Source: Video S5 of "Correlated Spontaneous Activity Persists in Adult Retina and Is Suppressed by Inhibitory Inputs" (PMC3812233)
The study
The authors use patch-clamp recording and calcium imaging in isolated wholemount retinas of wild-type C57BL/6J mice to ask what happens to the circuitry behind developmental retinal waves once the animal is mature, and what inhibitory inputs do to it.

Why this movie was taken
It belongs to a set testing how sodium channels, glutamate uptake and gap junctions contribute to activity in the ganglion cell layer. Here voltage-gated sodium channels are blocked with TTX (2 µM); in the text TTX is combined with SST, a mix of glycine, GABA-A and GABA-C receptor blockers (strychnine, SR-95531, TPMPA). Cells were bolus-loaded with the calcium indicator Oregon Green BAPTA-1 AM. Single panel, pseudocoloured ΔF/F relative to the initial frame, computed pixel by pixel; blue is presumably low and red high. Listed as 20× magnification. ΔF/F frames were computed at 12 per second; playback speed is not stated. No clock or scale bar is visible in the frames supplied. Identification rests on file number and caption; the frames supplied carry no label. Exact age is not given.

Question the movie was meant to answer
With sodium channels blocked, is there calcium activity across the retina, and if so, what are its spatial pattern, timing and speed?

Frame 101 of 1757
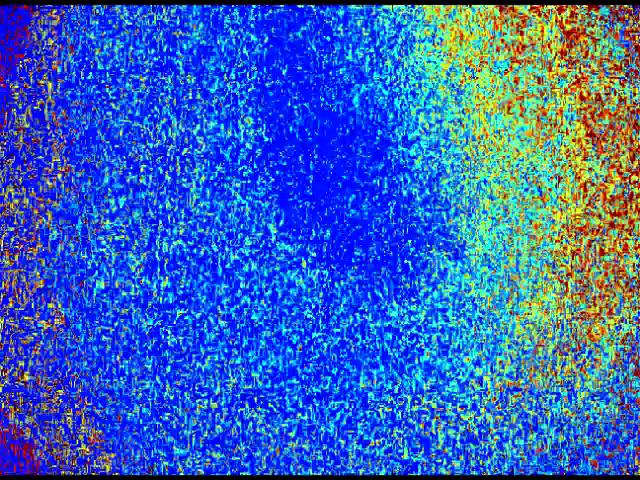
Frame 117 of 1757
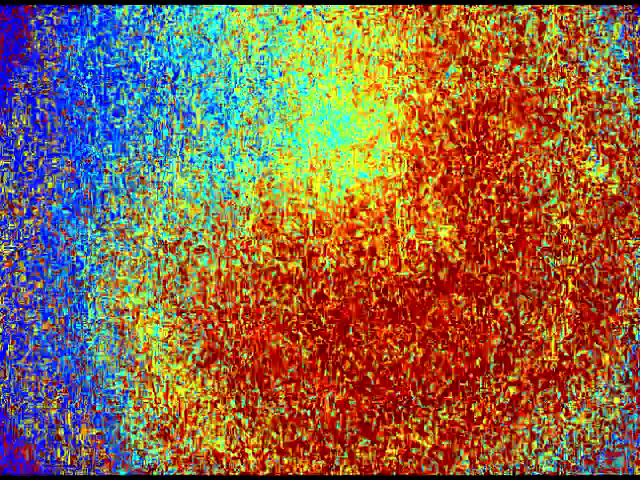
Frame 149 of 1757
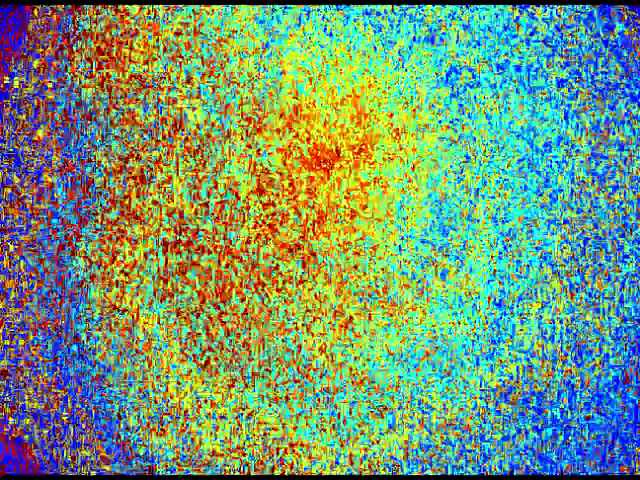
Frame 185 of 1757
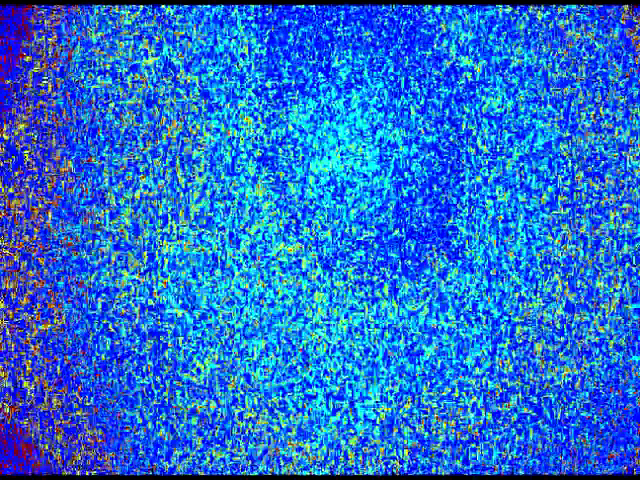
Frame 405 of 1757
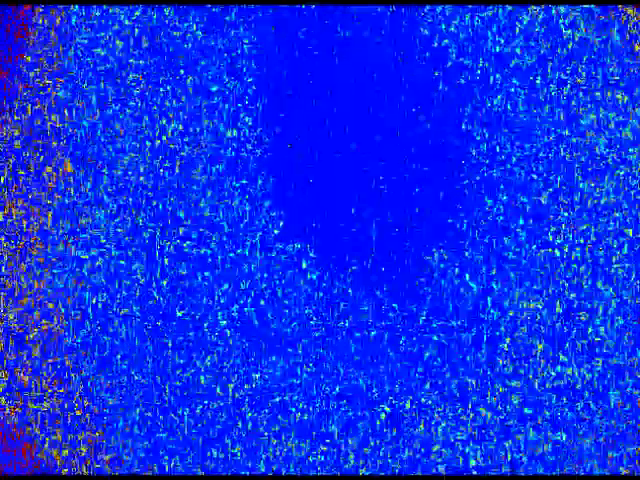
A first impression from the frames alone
Near-complete, self-ending waves cross mature retina with sodium channels blocked. In the frames, three calcium waves (from about frames 91, 690 and 1111) recruit the ganglion cell layer in sequence. The signal stays high well behind the front and mid-field, and each region resets in recruitment order. Developmental waves are known to disappear around eye opening, and TTX removes sodium spikes. Inference: a graded, regenerative process, probably bipolar glutamate release using calcium channels and possibly helped by gap junctions, can carry a wave in mature tissue. The identity of the drug condition rests on the caption, and the movie has no control of its own.

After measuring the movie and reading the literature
Mature retinal waves continue with sodium channels blocked
Three calcium waves cross almost the whole imaged patch of mouse retina in a movie captioned as having sodium channels blocked (and, by the text, inhibition too), which is what the source paper itself reports and illustrates.

Three of the five calcium events in this movie cross the imaged ganglion cell layer from right to left, with onsets centred on frames 109, 709 and 1132. The other two stay at the lower right and the first reader did not list them. How complete the three waves are depends on the cut: 99% or more of blocks at a low amplitude cut, 87 to 92% at twice that cut, against none in three quiet windows. The far-left edge responds more weakly. At least 97% of recruited blocks are active together in every wave, so the active zone fills the field rather than passing as a narrow band. Regions clear roughly, not strictly, in the order of recruitment (rank correlation 0.74 to 0.88 at half maximum); a patch in the first wave clears late.

The comparison movies fit. Waves appear with inhibition blocked (S3) and, slow and mostly partial, with glutamate uptake blocked as well (S6). None appear in the three nifedipine or MFA movies, once a cloud photograph spliced into S7 is set aside. No second TTX movie exists, so the TTX result cannot be repeated here.

Seen: waves in a movie captioned TTX. Not tested here: the cause. The paper shows an example cell in which large excitatory currents persist in TTX while spikes are gone. Without TTX, bipolar cells oscillate and stop in nifedipine, and ganglion cell oscillations stop with glutamate antagonists. I found no test of these drugs on top of TTX. Antagonists that silence the ganglion cell show that glutamate is the output, not that it carries the wave sideways; gap-junction spread remains the main rival, although MFA may be non-specific. Sodium channels still contribute: by the paper, intervals are about three times longer and waves about a fifth slower in TTX. The first reading also left out that inhibition is blocked. 

None of this is new. The source paper states that the waves persist under TTX with SST, plots their speed and interval, and its Figure 4A TTX row matches the first wave here. My speeds, 770 to 930 µm/s, lie above the paper's TTX mean of 637; they rest on an inferred 24 frames per second and a half-maximum front, and would halve at 12. Close relatives are developmental glutamatergic waves and zebrafish bipolar-driven waves. I withdrew the idea of all-or-none recruitment, since the failed events come in two different sizes. What remains, the clearing order, overlap and two failures, is descriptive, from one retina with a thresholded display. The observation is correct and already published.

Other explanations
(1) Mainly gap-junction or electrical spread, glutamate only as output: about 14%. For: MFA abolishes waves; iGluR block does not stop bipolar oscillation. Against: TBOA slows waves about fivefold, and MFA is possibly non-specific, as the authors say. (2) Incomplete TTX block: about 3%. For: no spike record in this movie. Against: spikes vanish in the Fig 4B TTX cell; 2 µM is a high dose (established knowledge). (3) Glial wave or spreading depression: about 1%. Against: speed of hundreds of µm/s and about 2 s duration; Ca rises coincide with sEPSCs in SST (peak r = -0.46). Not tested under TTX. (4) Illumination, focus or display artefact: about 2%. Against: travelling fronts of different shape in 3 waves and 0% in 3 quiet windows. For: the baseline noise declines and the upper-centre patch looks like a dye-loading or display effect (inference).

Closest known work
Nearest: PMC3812233 (opened), the source paper: same movie, condition and claim. Left over are clearing order, overlap and the 2 failed events, descriptive and from one retina. PMC4861735, Kerschensteiner review (opened, passages): developmental glutamatergic waves use lateral glutamate plus gap junctions, and blocking either stops them; immature retina, no TTX passage returned. PMC5025778 (opened, passages): larval zebrafish bipolar-driven waves need NMDA receptors, L-type channels and gap junctions; different species and age, no TTX passage returned. Blankenship et al. 2009 was not opened and is known here only as cited by the source paper.

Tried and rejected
All-or-none recruitment under TTX: withdrawn, because the failed events have graded sizes. More complete waves in TTX than SST: some S3 waves stop part-way, but field, display and frame rate differ and the Fig 4A SST row crosses its field, so no claim. The late upper-centre patch as physiology: more likely dye loading or display (inference). The S7 field-wide flash: a spliced-in cloud picture. Splices or repeats in the main movie: none found in the sampled frames.

